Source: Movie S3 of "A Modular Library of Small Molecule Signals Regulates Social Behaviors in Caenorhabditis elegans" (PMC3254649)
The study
The authors compare metabolites of wild-type worms and daf-22 mutants, identify ascarosides carrying an indole group (indole ascarosides, such as icas#3), and test how synthetic samples of these compounds affect worm behaviour.

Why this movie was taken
It records one spot assay with wild-type (N2) adult hermaphrodites at a low dose of icas#3. The view is a greyscale, label-free image of an agar plate; there is no fluorescent marker. The two small black circles are the scoring regions (zone A): 10 fmol icas#3 was added to the left one, and the right one is the control region. One worm was placed at each of the two X marks, at the top and bottom. The large outer circle is not explained in the caption. The movie plays at 40x actual speed; no clock or scale bar is visible in the frames supplied, and the real duration is not stated.

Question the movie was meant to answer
How do hermaphrodites move on the plate, and does their behaviour differ between the treated region, the control region and the rest of the agar?

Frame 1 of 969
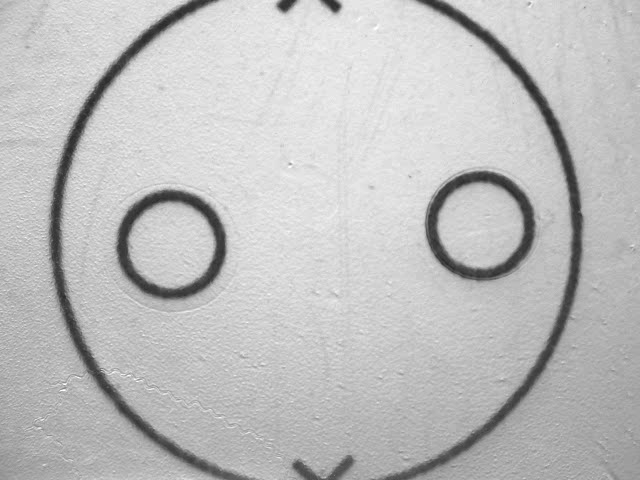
The system is a freely crawling adult *C. elegans* hermaphrodite and the chemistry of the agar beneath it. The worm moves by passing alternating dorsal and ventral muscle contractions along its body, pushing against the thin water film on the agar. As the head sweeps, amphid sensory neurons sample dissolved chemicals. In other work, some of these neurons, including ASK, detect ascarosides, and downstream interneurons adjust speed, reversals and turns. A worm can therefore collect at a source by steering toward it, or by slowing and turning back once inside.

The assay tests whether 10 fmol of icas#3, about six billion molecules, is enough to change that behaviour. The control region should reveal any response to the spot itself rather than to the compound.

No worm can be identified with confidence yet, either in the arena or in the treated region, so there is no behaviour to score; the starting marks lie at the cropped edges. Faint rims around both regions are probably the margins of the applied drops, so icas#3 may extend slightly beyond the drawn circle. A wavy groove crossing the lower boundary on the treated side looks like a crawling track, showing that a worm probably passed there earlier, though not which one or when.

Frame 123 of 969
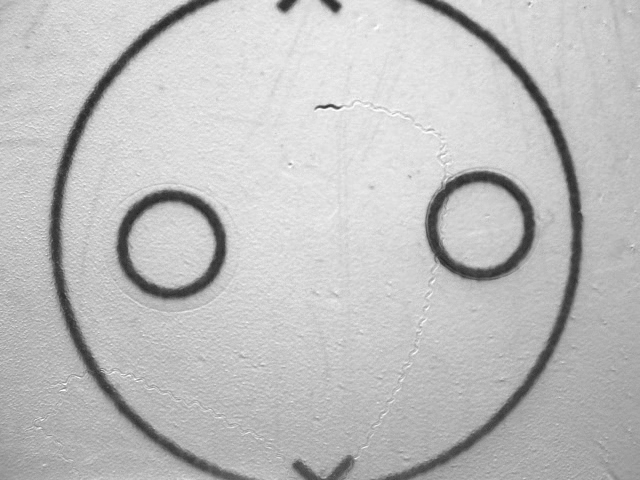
One worm is now roaming by forward crawling, and the control region does not hold it inside. It leaves the lower start mark, reaches the control circle by frame 43, cuts through its near edge and has its nose across the far rim by frame 53. Its groove preserves the dorsoventral bends that drove it forward.

At and just beyond that rim its progress nearly stops until about frame 95. It hesitates while crossing, pauses outside, then backs up twice, by about a third of a body length at frames 71–73 and again at frames 79–85, bending its head to a new side before it moves on. It then curves away and regains speed, crossing the upper arena toward the treated side. Reversals and turns occur spontaneously in worms off food, but their position here means the drop margin could have triggered them by touch or a change in the surface, without any icas#3.

The turn is not evidence of attraction: the worm has not yet touched the icas#3 region, and ascarosides are poorly volatile, so sensing it from there is unlikely. The pass gives a baseline: this worm did not stay in the control spot, but it did reverse at its edge. The second worm is not visible.

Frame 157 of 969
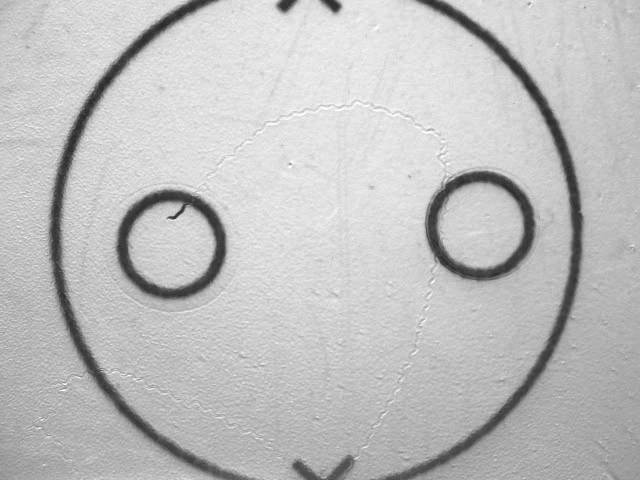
The roaming worm has now brought its chemosensory neurons into the icas#3 region, so the test of the compound begins here. It crawls about six body lengths in a smooth arc that straightens toward the treated spot, and by the current frame its head is inside, with the tail just clearing the inner edge of the drawn circle. The amphid endings sit at the nose, so they meet the compound before the rest of the body.

Entry shows no avoidance. The worm is slower from about frame 131 to frame 151 than in the faster stretch just before, but this pace lies within the range of its earlier crawling across open agar, and it speeds up again as it crosses the rim. The change is therefore no sign that it sensed icas#3 early, although some compound may have diffused outward through the agar. Its groove looks irregular at the edge, perhaps from contact with the drop margin.

The approach alone cannot separate steering from chance, since worms often arc this way spontaneously. Whether it stays inside, unlike its quick pass through the control region, will be more telling.

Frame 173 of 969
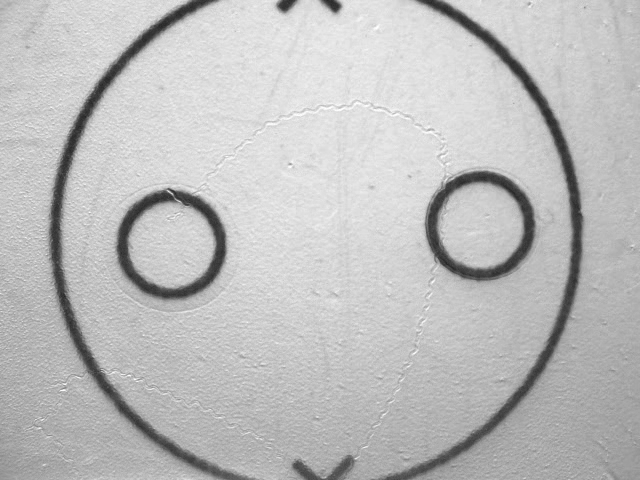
The worm has stopped advancing into the icas#3 region and changed course by a reversal followed by a turn. By frame 160 it is sliding tail-first, and by frame 165 it has backed a little over half a body length onto the drawn circle, leaving an empty groove where its head had been. It then bends sharply and by frame 173 lies across the edge, its presumed head at the outer side on a new heading, outward and well off its entry path.

In other work, AVA and other command interneurons drive backward crawling, and head and neck motor neurons shape the following turn. Here the trigger could be the compound, the surface or chance, especially since this worm probably made a similar manoeuvre beside the control region.

The earlier "no avoidance" therefore covers entry only: one withdrawal shows neither repulsion nor attraction. Its body still lies within the likely drop margin, so whether it leaves or circles back matters more.

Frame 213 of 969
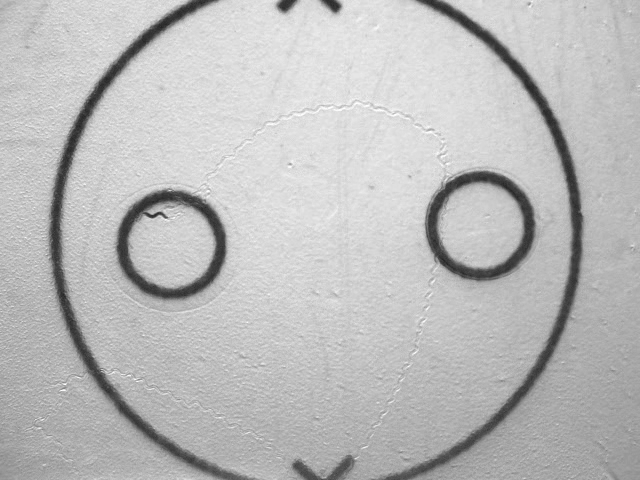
The worm stays at the icas#3 region through repeated changes of direction, which looks like local search. Its outward heading did not become an exit: the new groove ends near the likely drop margin, and by frame 177 the worm has backed toward its entry track. There it lies bent like a hook, sliding out and back along its own curve by up to about half a body length until frame 187. It then re-enters, travelling nearly a body length by frame 193, and reaches the far part of the inner edge by frame 205. It draws back from that edge at frame 207, pushes to it again by frame 211 and has withdrawn once more by frame 213, probably two short reversals.

It did not turn back like this inside the control region, though it did reverse twice just beyond that region's rim. One possibility is that icas#3 drives amphid neurons, and falling concentration at the edge makes downstream interneurons favour reversals and turns, which return the worm to the source. Because similar reversals happened at the control rim, the drop edge itself or a spontaneous bout of turning remains a strong rival; one worm cannot separate them.

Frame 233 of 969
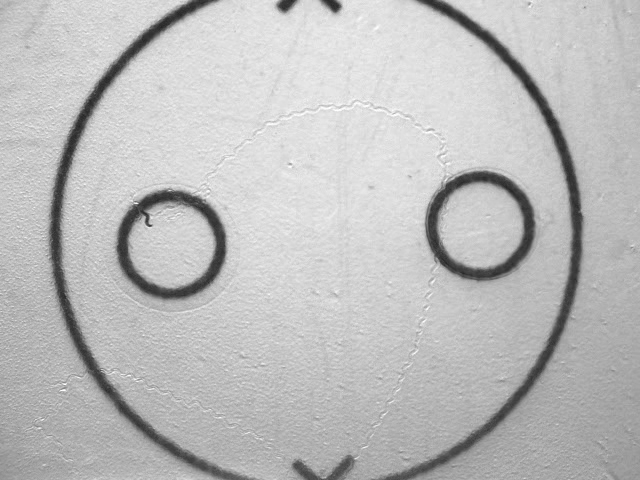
The worm pokes out of the icas#3 region and withdraws again, so it keeps working the boundary instead of leaving. After its last backward slide it moves about a body length between frames 213 and 216, putting roughly half its body across the drawn circle, to about the likely drop margin. By frame 220 it is backing inward along much the same path. It then nearly stalls, shifting only slightly to and fro until frame 230, before the inner end bends away and by frame 233 almost the whole body is inside.

The end that leads outward is the same one that led the forward re-entry, so it is probably the head, making this another reversal at the margin. A drop in icas#3 reaching the amphid neurons could bias command interneurons toward backing up, holding the worm near the source. That fits the local search suggested earlier, but the change in surface at the drop margin remains a rival trigger. The stall could reflect balanced forward and backward drive, though this is a guess.

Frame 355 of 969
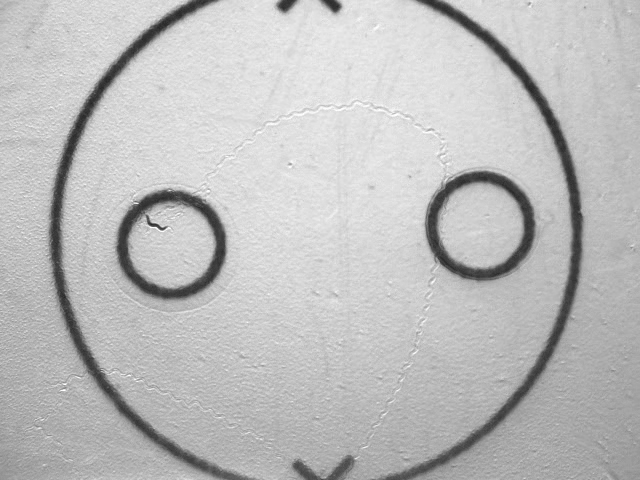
The worm has switched from exploring the boundary to nearly stationary dwelling inside the icas#3 region. Its whole body is within the drawn circle by about frame 241, the outer tip still touches the inner edge at times until about frame 269, and through frame 355 the worm shifts only a fraction of a body length to and fro, whereas it crossed about six in the 34 frames before entry. It is not paralysed or asleep: the end nearest the edge bends alternately to one side and the other while the inner end keeps nearly the same place. That end is probably the head, which supports the earlier reading that the worm poked out head first and backed in.

Head and neck muscles therefore stay active while the body wave produces little travel. In other work, hermaphrodite attraction to indole ascarosides needs ASK and the AIA interneurons (PMC3254651), so sustained input here may be suppressing forward speed. Contact with the drop margin, which lies outside the drawn circle, no longer explains its staying so well, though local agar texture or a spontaneous pause remains possible in a single worm.

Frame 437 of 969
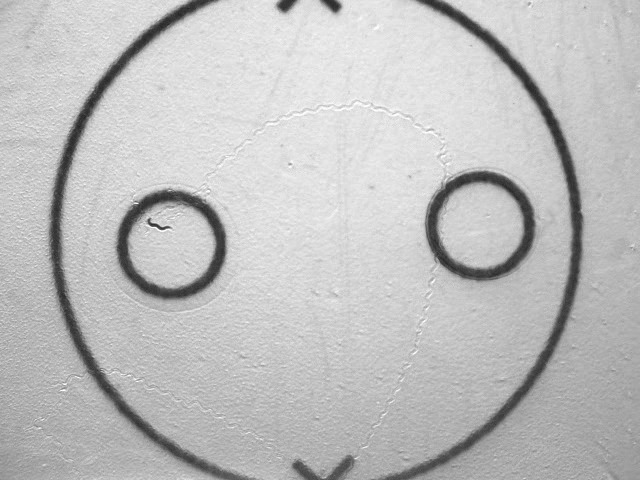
The worm maintains its dwelling state in the icas#3 region, moving back and forth without going anywhere. It makes two small excursions outward: its presumed head reaches the inner edge of the drawn circle at frames 407–413 and again at about frames 421–427, each time leaving an empty groove behind its inner end. Each time it slides back within a few frames and refills that groove, a shift of less than half a body length. The presumed head keeps bending to alternate sides, so the motor circuits remain active, and forward and backward drive probably alternate in short, nearly cancelling bouts.

The worm has now stayed in the circle for longer than its whole trip from the start of the movie to this region. That makes a brief spontaneous pause less likely, and there is no visible sign yet of the response fading through sensory adaptation. Sustained ascaroside input could be holding the locomotor circuit in this low-speed state, and turning back short of the drop margin suggests the margin itself is not needed; a long-lived behavioural state unrelated to icas#3 remains possible. The worm does not seek the centre, so the behaviour looks like retention rather than climbing a gradient. The second worm is still not visible.

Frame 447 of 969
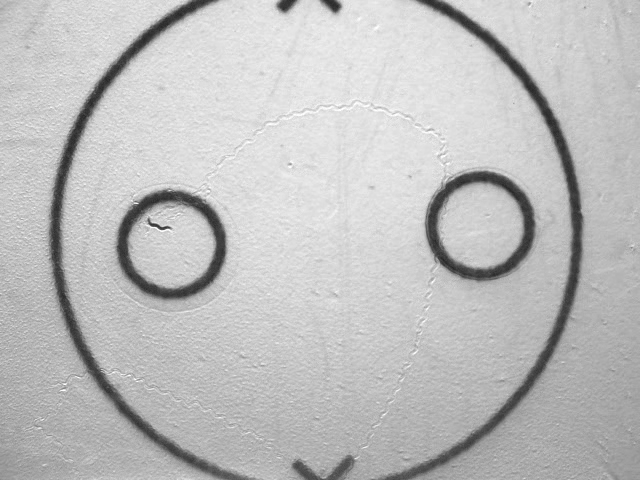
The worm stays in its low-speed dwelling state in the icas#3 region: its body bends remain in almost the same places while the presumed head keeps moving. The head end is hooked at frame 437, opens out by frame 440, lies flatter by frame 444 and is raised again at frame 447. Over the same frames the inner end shifts by only a small fraction of a body length, and no new groove forms.

Head and neck motor neurons are therefore still driving their muscles, while the wave along the trunk is too weak, or reverses too soon, to carry the worm away. Such head movements would keep the amphid endings sampling the agar, so continued icas#3 input could be sustaining the slow state, though these frames cannot show neural activity. The interval is too short to test adaptation and adds little to the case against a spontaneous pause.

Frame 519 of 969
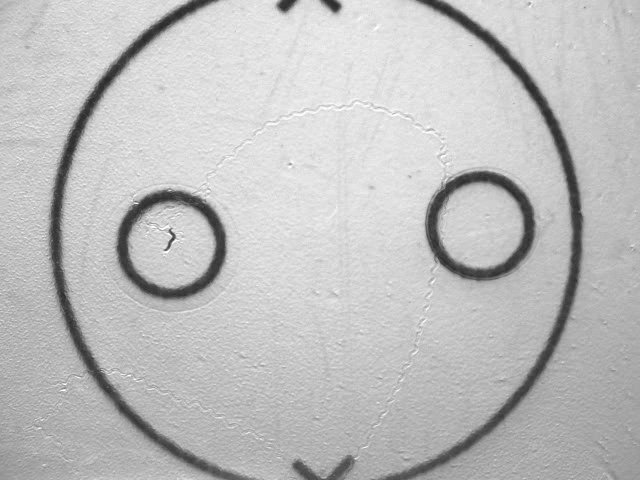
The worm remains in low-speed dwelling but now backs deeper into the icas#3 region and coils sharply on the way. It shifts inward by frame 453, leaving an empty groove, and its outer end bends steeply aside by frame 463. By frame 469 that end has curled right round to touch the trunk, making a closed loop, and it stays hooked while the body slides to and fro until about frame 491. The inner end then swings through its own bend onto a new heading across the old path by frame 507, and the body slips back slightly by frame 519. Net travel is under one body length in 72 frames, so locomotion is suppressed rather than blocked.

Such a deep coil is typical of the head, which supports the outer end as the head and makes the inward shift mostly backward crawling; the inner end's later swing keeps this tentative. In other work, deep coils also arise spontaneously as reorientation turns (PMC5030097), so icas#3 need not be the trigger. Here the coil produced no run away. The worm now lies near the region's centre, so "does not seek the centre" was premature, though backing and turning at low speed could bring it here without gradient climbing. Being well away from the drop edge weakens edge contact as the cause of its staying.

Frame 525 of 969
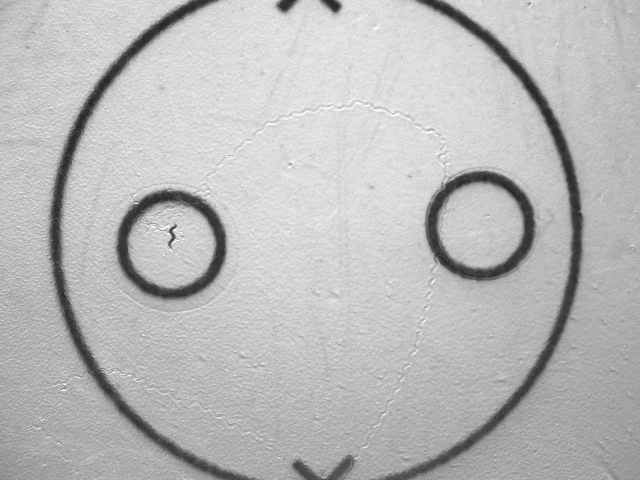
The worm stays in low-speed dwelling near the middle of the icas#3 region, and the slip-back seen at frame 519 continues as a short slide in the same direction. The end that had been trailing now leads. By frame 523 it has pushed onto fresh agar at an angle to its old groove, while the opposite end draws up and leaves a short empty groove by frame 525. The shift is only about a quarter of a body length, and the middle bend stays almost in place, as expected when the body slides along its own curve.

Because the leading end takes a new heading instead of retracing the old track, it may be the head, which would make the earlier inward drift mostly backward crawling; this remains tentative. Brief alternation between forward and backward command circuits would explain the small net travel. Six frames add little about whether icas#3 sustains it.

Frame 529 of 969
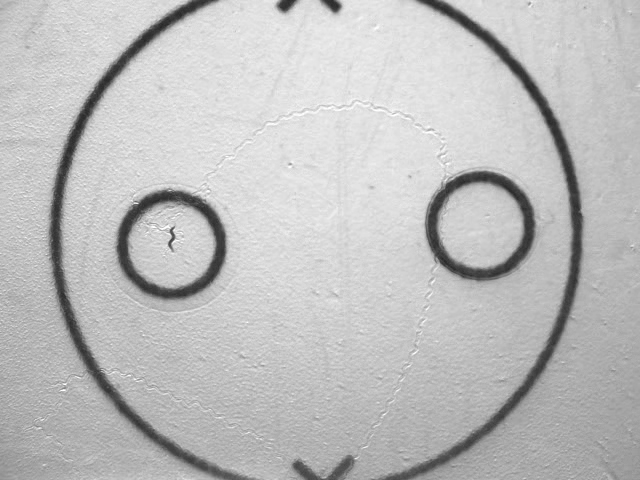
The worm remains in low-speed dwelling near the middle of the icas#3 region, and its short slide has now reversed again. The end that led at frame 525 draws back slightly, while the opposite end extends by about a tenth of a body length. The two middle bends hardly move, so the body is again slipping along its own curve, as if forward and backward drive were alternating in small bouts.

The extending end does not refill the groove it left; it pushes onto agar beside it on a new heading. This weakens the head assignment in the previous note, because both ends have now departed from their old tracks. A head making a small steering bend after a brief reversal would fit this end equally well, so head and tail remain unresolved.

Four frames show that the locomotor muscles are still active without producing travel, but add little about whether icas#3 is the cause.

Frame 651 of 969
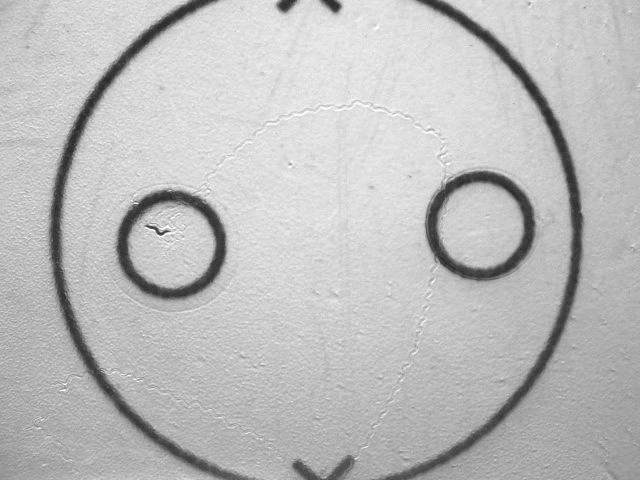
The worm stays in low-speed dwelling in the icas#3 region, interrupted by two deep bends, the second of which carries it back from near the middle toward its earlier resting site. It shuttles by small amounts until frame 567, then its inner end hooks sideways by frame 569 and the body lies in a broad hook until about frame 587. It straightens again by frame 595, nearly on its old line. A second bend then curls the inner end round: by frame 607 the body is folded into a deep U, and it slides along this curve until the other arm has drawn through at frame 611. After a short slide back it settles by about frame 625 on a new heading beside its old groove, toward the edge, and nearly stalls again, still wholly inside.

The inner end swings round to become the outer, leading end. Leading through a steep turn is typical of a head, but this appears to be the opposite end from the one that coiled at frame 469, so head and tail stay unresolved. Head and body motor neurons can evidently still drive vigorous bending, so the low speed is not muscle failure.

Net displacement is well under a body length in 122 frames. The return outward argues against steady climbing to the centre and fits retention by slow, poorly directed movement. Sustained icas#3 input could cause this, but a spontaneous dwelling state remains possible.

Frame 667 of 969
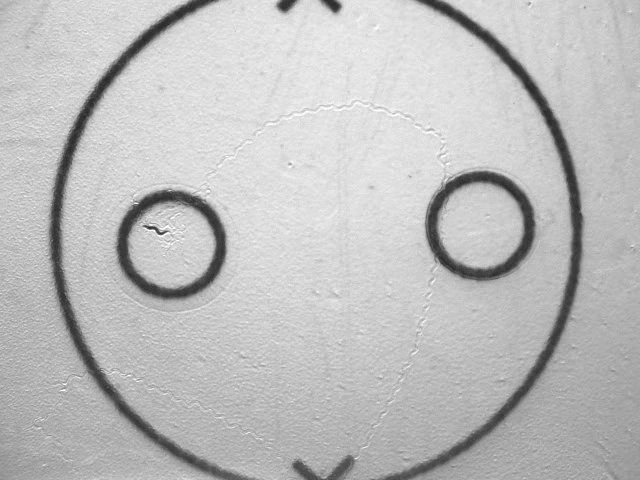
The worm remains in low-speed dwelling inside the icas#3 region, and its new heading toward the edge has not become an exit. It slides slightly inward until about frame 659, then back outward by roughly a sixth of a body length by frame 667, ending slightly closer to the edge than it began. Both ends shift together while the bends stay nearly in place, so the body is slipping along its own curve, probably as forward and backward drive alternate weakly.

No steep bend or new turn accompanies the slide. The deep bends seen earlier were therefore a limited bout, after which the worm settled back into the same slow state. That pattern fits continued icas#3 input suppressing forward speed, but a spontaneous long-lived dwelling state would look the same. This short interval neither separates them nor settles which end is the head.

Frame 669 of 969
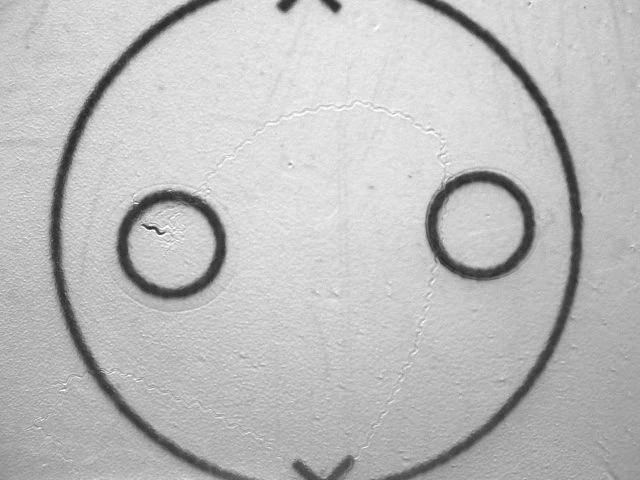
The worm is still in low-speed dwelling inside the icas#3 region, and the weak outward slide seen at frame 667 continues. The inner end withdraws along its curve by roughly a tenth of a body length, leaving a short empty groove, while the outer end advances slightly less and tilts onto a new angle. The middle bends keep nearly the same shape, so the body is again slipping along its own wave.

Even during this slide the worm moves at only about a quarter to a third of its approach speed. Its small net travel therefore probably reflects weak propulsion within each bout as well as frequent switching of direction. The tilt of the leading end would suit a steering head, but a tail pushed off its old track could look similar, so head and tail stay unresolved. The worm remains clear of the drawn edge, and two frames add nothing about whether icas#3 sustains the state.

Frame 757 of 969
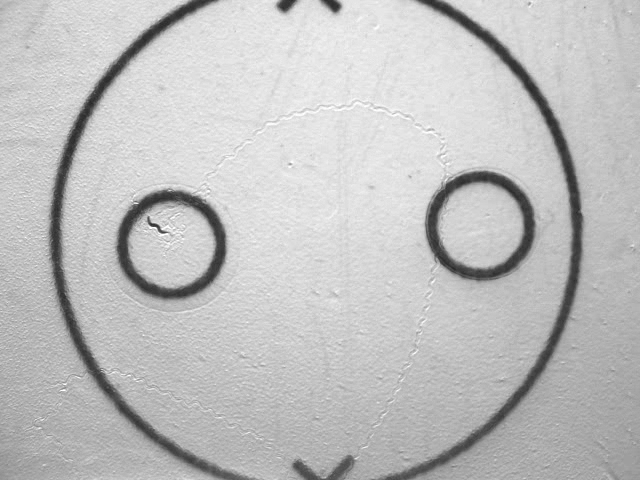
The worm remains in low-speed dwelling inside the icas#3 region, but now makes two larger excursions. In the first, its outer end pushes outward to the inner edge of the drawn circle by about frames 675–681, then the worm withdraws by up to half a body length by frame 685, so an outward bout ends in a reversal there. After smaller shuttling, the outer end hooks sideways by frame 727. By frame 739 the body has slid inward roughly two-thirds of a body length, and by frame 757 it has regained about two-thirds of that, with the outer end on fresh agar nearer its entry side.

The outer end repeatedly takes new angles while the inner end stays mostly among old grooves, so the outer end is probably the head. That fits the earlier deep turn if the former inner end swung round to face the edge.

The first reversal came as the nose end touched the edge of the circle, where icas#3 may begin to fall; the second inward slide began short of that edge, so contact with it is not required. Alternating backward and forward command drive, perhaps sustained by icas#3, would keep cancelling its travel; spontaneous dwelling remains possible. Retention shows no sign of fading.

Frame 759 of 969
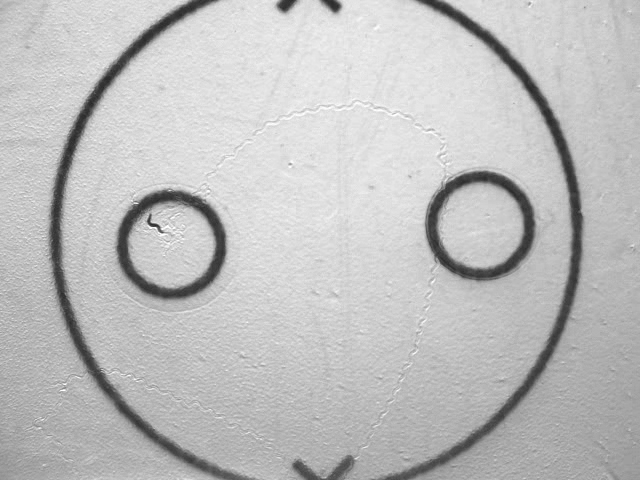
The worm is still in slow forward-and-back dwelling inside the icas#3 region, and the outward slide seen by frame 757 continues for roughly another tenth of a body length. Its inner end draws out of the old groove and leaves it empty, while the outer end pushes ahead and swings to the opposite side, sharpening the bend just behind it. The trunk bends hardly change place, so the body is following its own curve as it creeps forward.

A quick side-to-side swing at the leading end fits head and neck muscles steering a slow forward bout, which modestly supports the outer end as the head. Speed is still only about a third of that on approach, so propulsion remains weak even while travel is in one direction. The head is now close to the drawn edge but has not crossed it; whether it reverses or leaves will say more about retention than these two frames can.

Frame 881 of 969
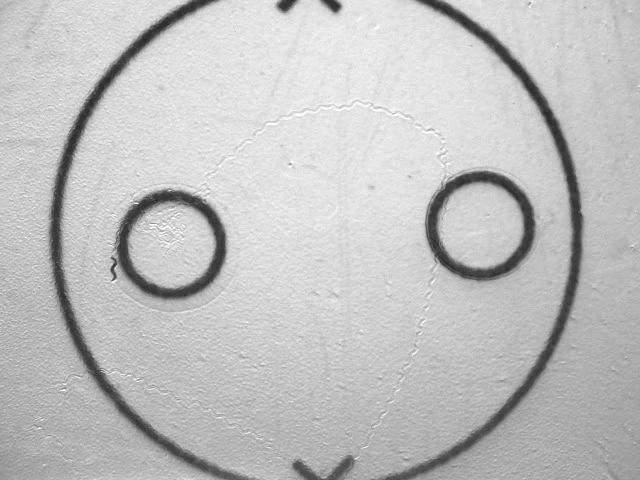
The worm leaves the drawn icas#3 circle, but only after its edge has repeatedly turned it back. It slides inward, bends steeply by frame 765 and swings onto a new heading, reaching the edge by frame 775. After a short withdrawal it pokes its leading end across to about the drop margin by frame 787, draws back by frame 789, pokes out again by frame 793 and backs in fully by frame 799. It then turns and heads for another part of the edge, straddling it from about frame 815. There it stalls: the outer end probes to one side at frames 831–835 and is pulled back by frame 839. Only then does it bend the other way and follow the rim, lying along the outer side of the circle by about frame 845, and cover roughly a body length between frames 861 and 881 at about a third of its approach speed.

The same end leads each poke, so it is probably the head, and these withdrawals repeat the boundary reversals seen soon after entry. They fit a fall in icas#3 at the nose biasing command interneurons toward backing up, but the drop margin's surface could do the same, as it may have at the control rim. The edge is evidently not an absolute barrier. Adaptation, diffusion of icas#3 or a spontaneous switch toward roaming could each have released forward drive. The rim-hugging path could reflect residual compound nearby or guidance by the margin.

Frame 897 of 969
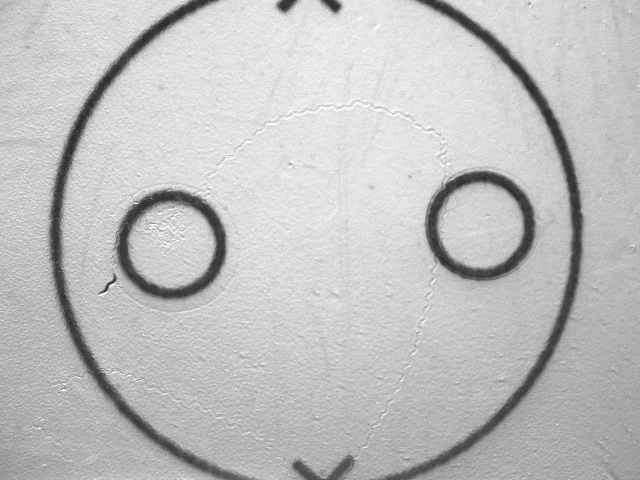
The worm gives up following the rim and turns outward, so leaving the icas#3 region now looks more like a real departure than a wide local search. It nearly stalls until frame 889, advancing only about a fifth of a body length, then its leading end swings away from the drop margin by frame 892. The rest of the body follows through the bend, and by frame 897 the worm points obliquely into open agar, with its trailing end still near the margin.

A leading end that bends first while the trunk follows fits forward crawling, with head and neck motor neurons steering. Guidance by the rim was therefore brief at most. A drop in icas#3 at the nose did not trigger a visible reversal this time, as expected if the worm has adapted or the compound has spread, though a spontaneous switch remains possible. Speed after the turn is still only about a third to two-fifths of approach speed, so full roaming has not resumed.

